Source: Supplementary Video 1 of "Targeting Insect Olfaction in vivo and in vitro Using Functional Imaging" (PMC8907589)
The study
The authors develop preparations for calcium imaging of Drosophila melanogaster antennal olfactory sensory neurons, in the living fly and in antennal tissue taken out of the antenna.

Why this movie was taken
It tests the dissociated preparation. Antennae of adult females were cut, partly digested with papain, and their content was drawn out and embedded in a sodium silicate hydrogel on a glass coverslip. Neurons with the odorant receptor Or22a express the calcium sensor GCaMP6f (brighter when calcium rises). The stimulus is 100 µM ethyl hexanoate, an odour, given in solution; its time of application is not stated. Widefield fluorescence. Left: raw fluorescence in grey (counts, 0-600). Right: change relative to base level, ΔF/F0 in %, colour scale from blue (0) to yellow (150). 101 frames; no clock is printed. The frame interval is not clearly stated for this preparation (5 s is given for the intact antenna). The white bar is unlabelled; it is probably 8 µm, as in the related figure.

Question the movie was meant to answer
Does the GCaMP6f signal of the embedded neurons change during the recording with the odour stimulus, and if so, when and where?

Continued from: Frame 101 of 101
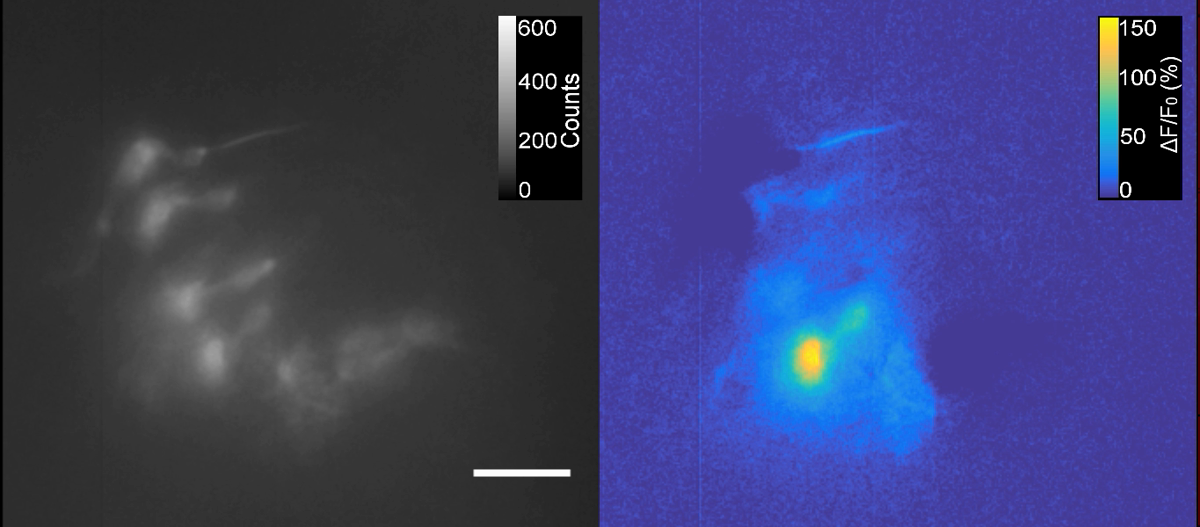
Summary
Or22a neurons sense odour in the outer dendrite, where Or22a and Orco form a ligand-gated cation channel. From other work, ethyl hexanoate activates Or22a [PMC11891828], calcium and other cations enter, and depolarisation can recruit voltage-gated calcium channels in the soma. GCaMP6f reports the combined calcium rise.

The dissociated neurons stayed near rest through frame 21, with only faint, unsteady flickers and slight dimming. At frame 22 the tissue was briefly displaced sideways by about 0.3 µm, and the signal rose abruptly in the uppermost neuron's outer dendrite, the second soma and the faint process below the third soma. Inner dendrites followed at frame 23. The second soma peaked near 115% ΔF/F0 around frames 26-27, the third near 110% around frames 29-31 and the uppermost at about 25% around frames 32-34, while fine strands in the cluster reached about 100%. Each then recovered at its own pace, probably as extrusion and stores outpaced entry. From about frame 78 a further soma brightened below the third, reaching about 145% by frames 95-97 and holding. Growing below-baseline areas show that drift or bleaching distorted the late signals. Frames cannot be converted reliably to seconds.

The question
Yes, the GCaMP6f signal changes; whether the odour caused it is only partly answered. Frames 1-21 are a quiet baseline, the rise begins at frame 22, and frames 23-31 show it growing in the somata, the uppermost outer dendrite and the cluster. Frame 38 shows cells at different stages of decay, and frame 101 the late neuron. Strong increases in somata that hold position, an outer dendrite that brightens without narrowing, and the order from outer dendrite to soma in the uppermost neuron favour calcium entry through the receptor and suggest that at least some embedded neurons still respond. However, the odour time is not stated, no solvent control is shown, and the jolt at frame 22 probably marks added solution, so a mechanical or solvent effect cannot be excluded.

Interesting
The uppermost neuron's outer dendrite rises within two frames, its thickening a frame behind and its soma several frames later. The thread then keeps about 30-45% ΔF/F0 to the end, still over twice its starting signal above the local glow, while the soma falls back. Receptor current may persist, or extrusion may fail: the exchanger CALX sits mainly in outer dendrites and is inhibited by high calcium [PMC6038709]. The early order is fairly certain; the cause of the lasting signal is not. A calcium-insensitive red reference, odour washout, an Orco antagonist and a CALX inhibitor would test this.

One neuron loads more than 50 frames after the others, its dendrite before its soma. Slow odour diffusion, delayed excitation or failing calcium control could explain it. A real calcium rise is likely, as the soma brightens without narrowing; its cause is unknown. Tracer dye in the gel, a viability dye and a second odour pulse could separate these.

Somata peak and recover at different times although they should share one receptor. Clearance or adaptation may differ between cells, or papain may have injured some. The difference is fairly certain, its origin not. Repeated pulses, uniform direct Orco activation and blocked calcium extrusion would help.

